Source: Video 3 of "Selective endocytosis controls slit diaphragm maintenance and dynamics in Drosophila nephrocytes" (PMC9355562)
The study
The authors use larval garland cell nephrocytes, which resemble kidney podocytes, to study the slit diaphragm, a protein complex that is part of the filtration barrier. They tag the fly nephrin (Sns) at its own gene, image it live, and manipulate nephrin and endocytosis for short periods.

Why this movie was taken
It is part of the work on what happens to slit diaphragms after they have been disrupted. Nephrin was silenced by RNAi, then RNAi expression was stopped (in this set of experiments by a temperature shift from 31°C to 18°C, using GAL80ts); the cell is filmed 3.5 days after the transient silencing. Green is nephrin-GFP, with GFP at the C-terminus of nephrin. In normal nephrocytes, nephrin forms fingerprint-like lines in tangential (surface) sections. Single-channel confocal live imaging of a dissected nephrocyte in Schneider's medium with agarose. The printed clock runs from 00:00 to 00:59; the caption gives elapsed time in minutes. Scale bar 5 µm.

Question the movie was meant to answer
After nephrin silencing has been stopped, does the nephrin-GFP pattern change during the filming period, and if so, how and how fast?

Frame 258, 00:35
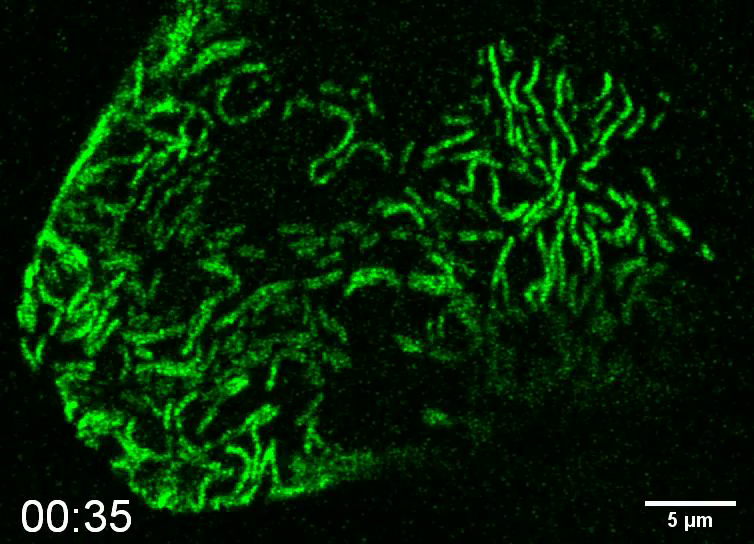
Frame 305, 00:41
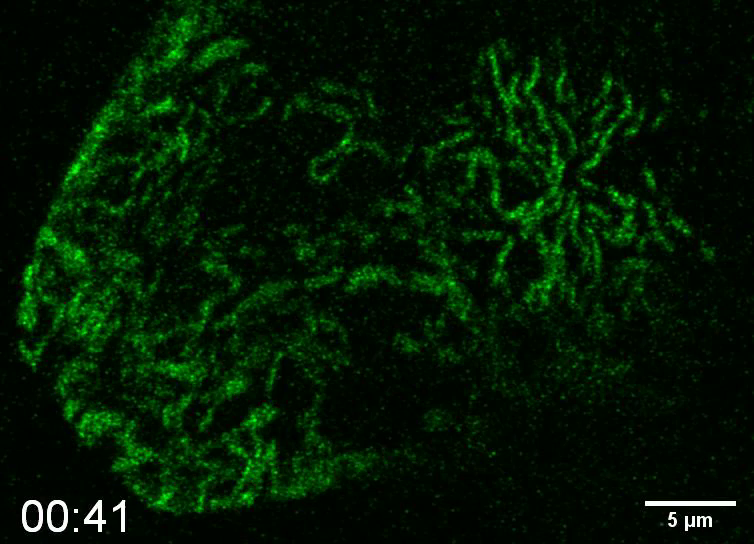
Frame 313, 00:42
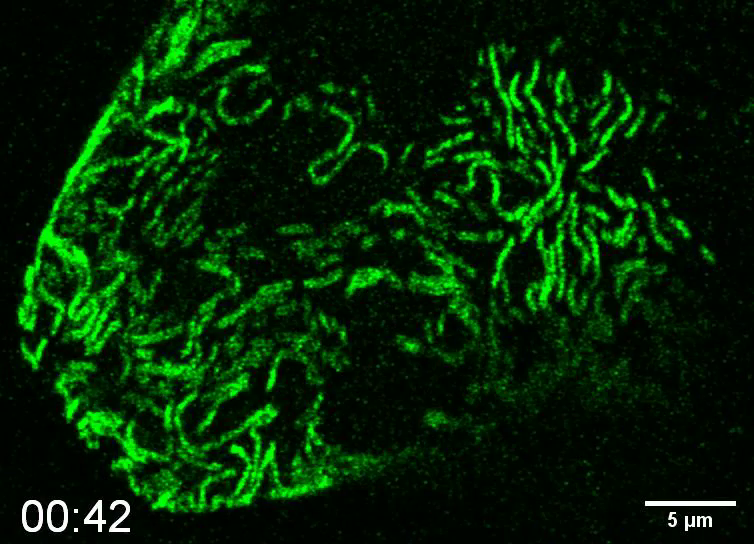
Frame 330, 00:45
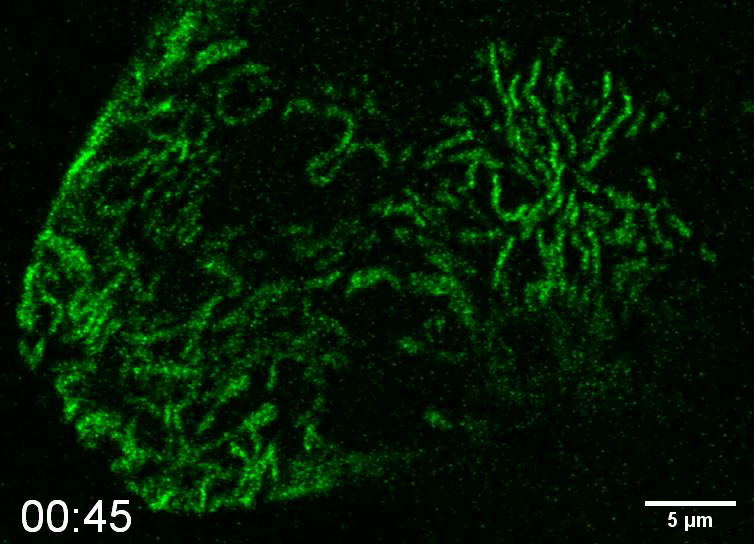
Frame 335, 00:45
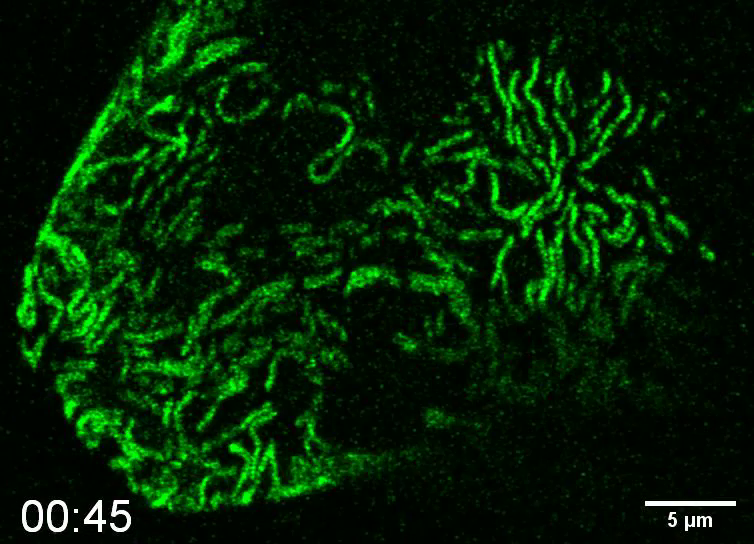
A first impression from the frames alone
A nephrin line retracts from its free end and leaves a bright knob. The frames show a smoothly curved line with a tapering free end until about 00:33. The tip then dims, draws back a few tenths of a micrometre by about 00:41, and ends in a bright knob in the sharp views at 00:42, 00:45, 00:52 and 00:59. Neighbouring lines in the bundle keep their ends, so cell-wide refocusing explains it poorly. The knob suggests that nephrin collapses or slides back along the line instead of being lost (inference). A free end may lack binding partners, the membrane furrow beneath it may close, or the knob may be nephrin gathered for endocytosis. A local tilt that turns the tip upright is the main alternative.

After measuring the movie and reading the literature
A kidney-filter protein line shortens at one end
In one living fly filtration cell, one line of the filter protein nephrin appeared to shorten by about 0.4 micrometres from its free end within roughly ten minutes, and two similar changes were seen in one untreated cell, so this is not special to recovery.

First, what is missing: there is no z-stack, no membrane or Kirre marker and no blind count, so the cause of this event is untested. It is one line end in one recovering cell.

The paper asks whether slit diaphragms, the nephrin-containing filter junctions, can be rebuilt after nephrin is removed, and sums up this hour as slow recovery with minor changes. The first reader saw one curved nephrin line pull back from its free end and leave a bright knob.

The shortening is there. The tip is nearly still from 9 to 30 min, moves about 0.4 µm, mostly between 30 and 39 min, and stays. Over 192 detected ends the median shift is zero with a spread of 1.5 pixels; this end shifts 8.5. Nearby lines keep their place in the overlay, and tip position does not follow sharpness. One nearby end also reads 9 pixels, which I take as a detector error, and two dim ends elsewhere read 7 and 4. An earlier, smaller shift falls in a refocusing period.

The knob is modest: the end brightens by about 8% and widens slightly, and its ratio to the mid-line overlaps before and after. The first reader suggested nephrin slides back instead of being lost. For this line the sums disagree: about a third of the vacated signal reappears near the new end and two thirds does not, in low-saturation frames too. Removal, diffusion off the junction, or tilting out of focus could each account for the missing part. Tilt is less likely because neighbours do not move, but it is not excluded.

The untreated control, Video 1, limits the meaning. Of three sites I chose by eye, two ends clearly shift, by about 8 and 6.5 pixels, and a third by 3, near the detector spread. Net loss is clear at only one; at the weakest site the summed signal rises before it falls. So shortening is not special to recovery, and loss does not always go with it. Deterioration of dissected cells could cause all of it.

The paper reports live gap growth and clusters only under Rab5 silencing, and shortened lines after nephrin loss are known. What is left as new is small: end shortening seen live in one recovering and one untreated cell. Z-stacks with Kirre and a membrane marker, counted blind in untreated cells, would settle it.

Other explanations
(1) Local tilt or fold of the tip out of the section: about 25%.
For: predicts a knob; the line also straightens; Video 1 drifts too.
Against: nearby lines do not move, it lasts 20 min, and a 0.4 µm upright piece should add more light to the knob (inference; section thickness not given). Not excluded.

(2) Full conservation by sliding into the knob: about 10%. Against, for this line: net loss of 201-288 units. For: control site B kept its signal until the last bins, and part of the gain in the profile could not be separated from straightening of the arm.

(3) Whole-cell refocus, drift, bleaching or saturation: about 5%. Against: neighbouring regions at 0.94-1.02, r = 0.07 with sharpness, same result in low-saturation frames.

(4) Deterioration or phototoxicity as the trigger: compatible with the best reading and untested; gaps in the control also widen.

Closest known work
Nearest: PMC9355562 (source, opened). Same: lines shorten after nephrin loss over a day or more; live clusters and growing gaps within 1 h under Rab5 silencing; turnover in minutes by FRAP. Left as new: end shortening seen live without Rab5 silencing, in 1 recovering and 1 untreated cell.

PMC12489029 (opened): 29 h of sns silencing shortens the lines; line ends seen by cryo-ET; no dynamics.

PMC10546876 and PMC8710305 (opened by keyword only): assembly, and endocytic remodelling in CUBAM mutants; no live end shortening in the passages shown.

PMC10851022 (opened): no match for the terms searched.

PMC8111712 (listing only): clathrin-mediated endocytosis and recycling of slit diaphragm proteins.

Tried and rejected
Masked phase correlation returned only zeros, not used. The automated end search gives false shifts of 20 px or more where line level dips (galleries), so its counts (10 of 209 in the main movie, 10 of 160 in Video 1) are not event rates; its second version excluded this tip through the text mask. Box sums suggested no gain at the knob, but the box included the vacating edge; the profile test corrected this to a partial gain. Video 4 tip tracking failed. Control sites were chosen after viewing, and the printed values for site C were cut off after the 28 min bin, so neither a rate nor a late value for C is claimed. My earlier draft called end shortening a general behaviour and counted 3 of 3 control repeats; the counts do not support that and it is withdrawn.

